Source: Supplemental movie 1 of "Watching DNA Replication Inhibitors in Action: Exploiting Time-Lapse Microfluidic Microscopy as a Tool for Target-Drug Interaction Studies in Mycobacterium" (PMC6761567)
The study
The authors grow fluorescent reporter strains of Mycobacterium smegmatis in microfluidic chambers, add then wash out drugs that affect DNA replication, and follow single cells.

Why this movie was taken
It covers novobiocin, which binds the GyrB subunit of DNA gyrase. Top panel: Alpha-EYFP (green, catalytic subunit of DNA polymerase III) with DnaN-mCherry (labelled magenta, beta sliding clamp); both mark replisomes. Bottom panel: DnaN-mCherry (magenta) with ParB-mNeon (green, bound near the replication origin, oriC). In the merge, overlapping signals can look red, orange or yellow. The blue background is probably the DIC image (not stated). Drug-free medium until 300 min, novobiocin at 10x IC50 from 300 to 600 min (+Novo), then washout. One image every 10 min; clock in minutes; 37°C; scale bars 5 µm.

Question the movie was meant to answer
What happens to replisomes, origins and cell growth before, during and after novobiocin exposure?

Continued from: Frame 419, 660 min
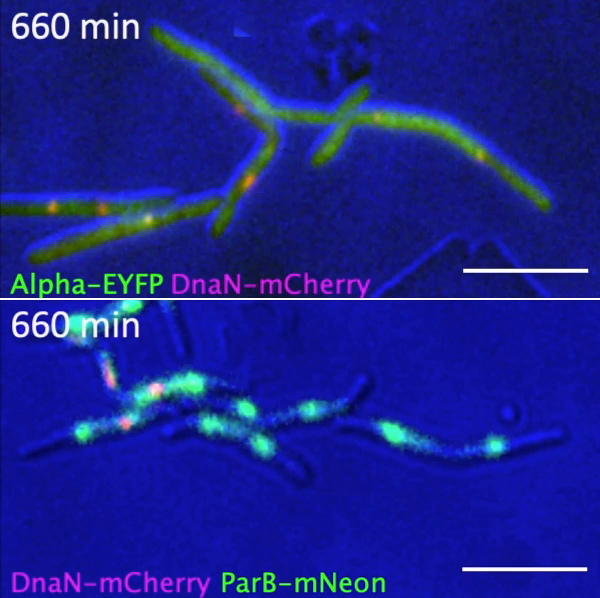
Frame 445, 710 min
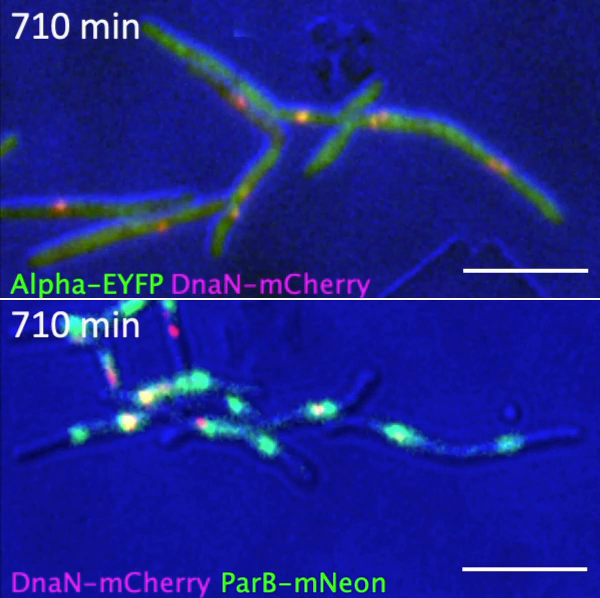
By 110 min after washout, initiation has probably resumed in both strains. In the Alpha/DnaN strain, the long daughter's lagging half gains a compact focus carrying polymerase and clamp at 680 min, ending a gap of about 180 min, and keeps it. Beyond the constriction, replisomes persist on both presumed chromosomes and move from about 4.4 to 5.2 µm apart, while the kink cell's replisome resolves into two foci. Recovery is uneven: another cell's second focus is absent by 710 min.

The ParB/DnaN strain is now catching up. DnaN moves onto compact ParB in two cells and appears beside a lower neighbour's origin by 690 min. The streaked cell regains DnaN within its inner ParB from 700 min, after about 160 min without a clear focus, and the cell next to it does the same within a broadened ParB focus by 710 min. Clamp loading at several origins favours new initiation, though older forks moving near them and focus changes remain possible without clear ParB splitting. Outer poles advance about 0.3–0.7 µm, so elongation continues.

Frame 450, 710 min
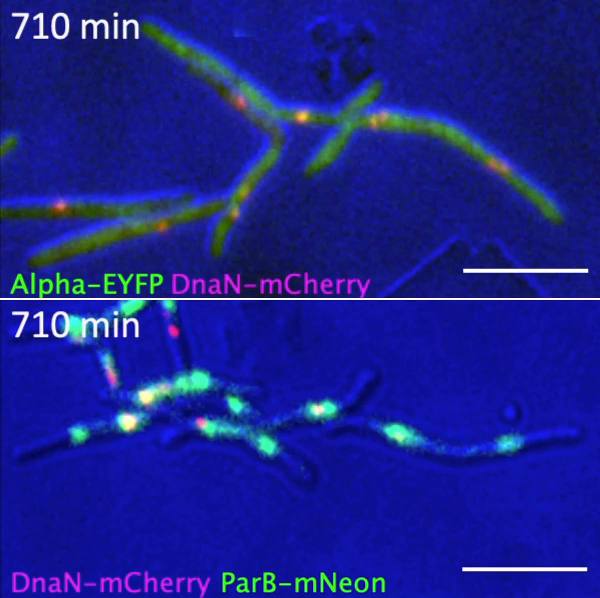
The clock still reads 710 min and neither strain has changed, so this is the same sample, and its unchanged foci say nothing new about how stable the recovering replisomes are.

Two details refine the last note. In the Alpha/DnaN strain, both replisomes beyond the constriction are drawn out along the cell: one appears as two adjacent parts only about 0.4 µm apart, the other as a short streak carrying polymerase and clamp. Sister forks are probably beginning to part on both presumed chromosomes, though this spacing is close to the resolution limit. In the ParB/DnaN cell next to the streaked one, DnaN sits inside a ParB focus that extends to either side of it, and the streaked cell's inner ParB holds a weaker DnaN focus in the same way. Drug-free cells looked similar as their origins doubled, so these are the best candidates for re-initiation after washout, but two separate ParB foci are still needed to show it.

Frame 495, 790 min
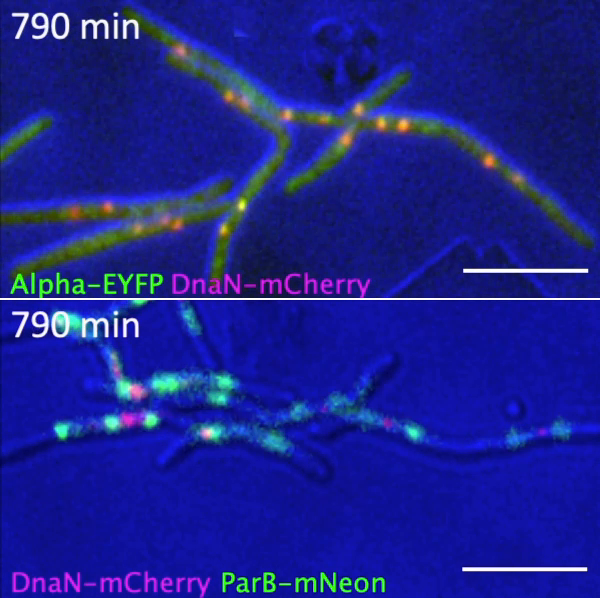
Around 190 min after washout, initiation has recovered in several ParB/DnaN cells, because copied origins now visibly separate. In the cell next to the streaked one, the broadened ParB cluster is two foci by 720 min, with DnaN between them from 740 min at a spacing of roughly 1.6–1.9 µm. The streaked cell doubles both its origins: its inner ParB parts from about 730 min and spans about 2.6 µm by 760 min, and its outer ParB parts from about 740 min and reaches nearly 2 µm, with DnaN between each pair. In the cell at the far end of the chain, DnaN sits between ParB foci about 1.6 µm apart, and an upper cell shows a similar arrangement. Forks can therefore start again, and origins can partition, once novobiocin leaves GyrB. Weaker ParB in some cells may reflect focus.

In the Alpha/DnaN strain, most single replisomes become pairs 0.9–1.5 µm apart, many by 750 min, probably sister forks parting, though some could be extra initiations. Replisomes also appear in both new-pole arms of the long daughter. Outer poles advance about 0.9–1.6 µm in 80 min, so elongation continues, perhaps somewhat faster than just after washout.

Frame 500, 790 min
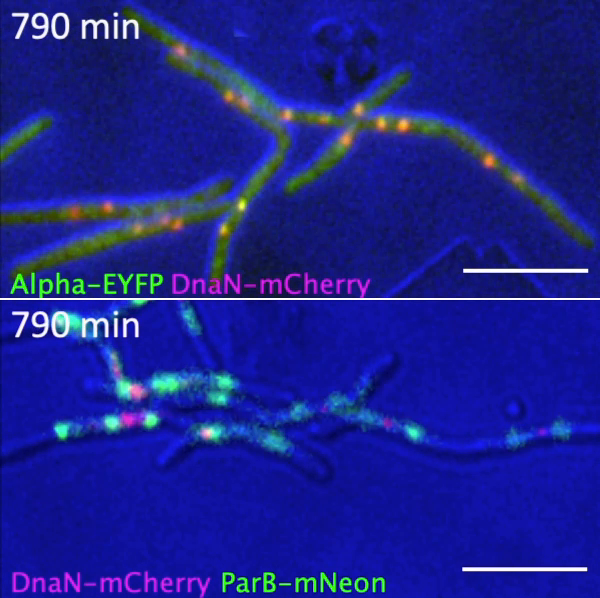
The clock still reads 790 min and both strains look the same, so this is the same sample. It says nothing new about how lasting the recovery is.

Two details qualify the last note. In the ParB/DnaN strain, recovery is not synchronous: while some neighbours hold DnaN between separated origins, the lower middle cell still has DnaN overlapping one compact ParB focus, and ParB in its other half is spread out with no distinct clamp. The first origin may have just initiated and the second may still be waiting, though focus could hide a weak clamp.

In the Alpha/DnaN strain, one cell below the kink carries a polymerase-rich replisome about 1.2 µm from a weaker one, whereas the paired foci of a neighbour are richer in clamp. Replisomes are probably at different stages, since clamps can remain on DNA behind advancing forks, but focus and expression could also shift this balance.

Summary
Each *M. smegmatis* cell loads polymerase (Alpha) and clamp (DnaN) at oriC. Forks then copy the chromosome while ParA/ParB probably moves the new origins apart, and gyrase relieves the strain ahead of the forks. Without drug, DnaN foci were lost and then reappeared at the origins within about 20–30 min, ParB foci doubled about every 140 min, and cells grew and divided (0–290 min). Novobiocin, present from 300 min, did not dissolve replisomes quickly. One origin even loaded DnaN at 320 min and split by 330 min, other origins kept separating to 420 min, and elongation and division continued. Later the cells diverged: both halves of the long Alpha/DnaN daughter lost their replisomes (by 450 and 500 min) without lasting replacement during exposure, while the kink cell kept its own. ParB foci repeatedly spread and tightened, and after the early splits no origin clearly doubled until after washout. The long daughter then regained replisomes at 650–680 min. ParB foci doubled from about 720–740 min, including both origins of the streaked cell, and by 790 min many cells held paired replisomes.

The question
The movie answers partly. Before the drug, replication, origin separation and growth proceed together. During exposure, forks probably slow: DnaN lasted about 110 min per round without drug, but about 250 min in the streaked cell and more than 300 min, with dim intervals, in some others. Published work on this drug likewise reports slowed replisomes, with some cells replicating throughout treatment and others terminating (PMC8069432). Re-initiation is delayed. One outer pole advanced at about 1.1 µm/h before the drug, 0.75 µm/h during it and 1.0 µm/h from 710 to 790 min; 30–50% slower elongation has been reported (PMC8069432). After washout, replisomes return over about 50–110 min and copied origins separate from about 120–140 min, so the effect is at least partly reversible. The paper's nalidixic acid movie differs: DnaN foci disperse within about 30 min of drug addition, so gradual loss is not a general effect of blocking gyrase. The movie cannot show whether lost replisomes had finished or collapsed, because foci do not measure DNA synthesis. There are few cells, no untreated control over the same period, and uncertain focus.

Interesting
1. ParB clusters spread and recondensed within 10 min under novobiocin (520–560 min), and several remained diffuse at 790 min, whereas ParB stayed compact in the nalidixic acid movie. Supercoiling helps ParB condense DNA *in vitro* (PMC11602141), so relaxed DNA may loosen the clusters. Confidence is low: tilting cells could mimic this, and overall ParB signal also rose during exposure. Z-stacks, ParB ChIP-seq and a novobiocin-resistant GyrB strain would test it.

2. Both halves of the long daughter, which had begun their round by about 230 min, lost replisomes while the kink cell, whose round began from about 260 min, kept its own. Cell-cycle stage at exposure may set the outcome: for another ATPase inhibitor, rounds begun closest to drug addition lasted longest (PMC8069432). Confidence is moderate for the difference, low for the cause. Many cells could be sorted by time since initiation, with labelled nucleotides to show synthesis.

3. After washout, many replisomes became pairs (by 750 min), and the long daughter's new-pole arms also gained them. Cells that grew while initiation was delayed may then start several rounds close together. Confidence is moderate for the pairing, low for extra initiation. Counting origins per cell length and measuring origin-to-terminus ratios would separate parted forks from extra rounds.

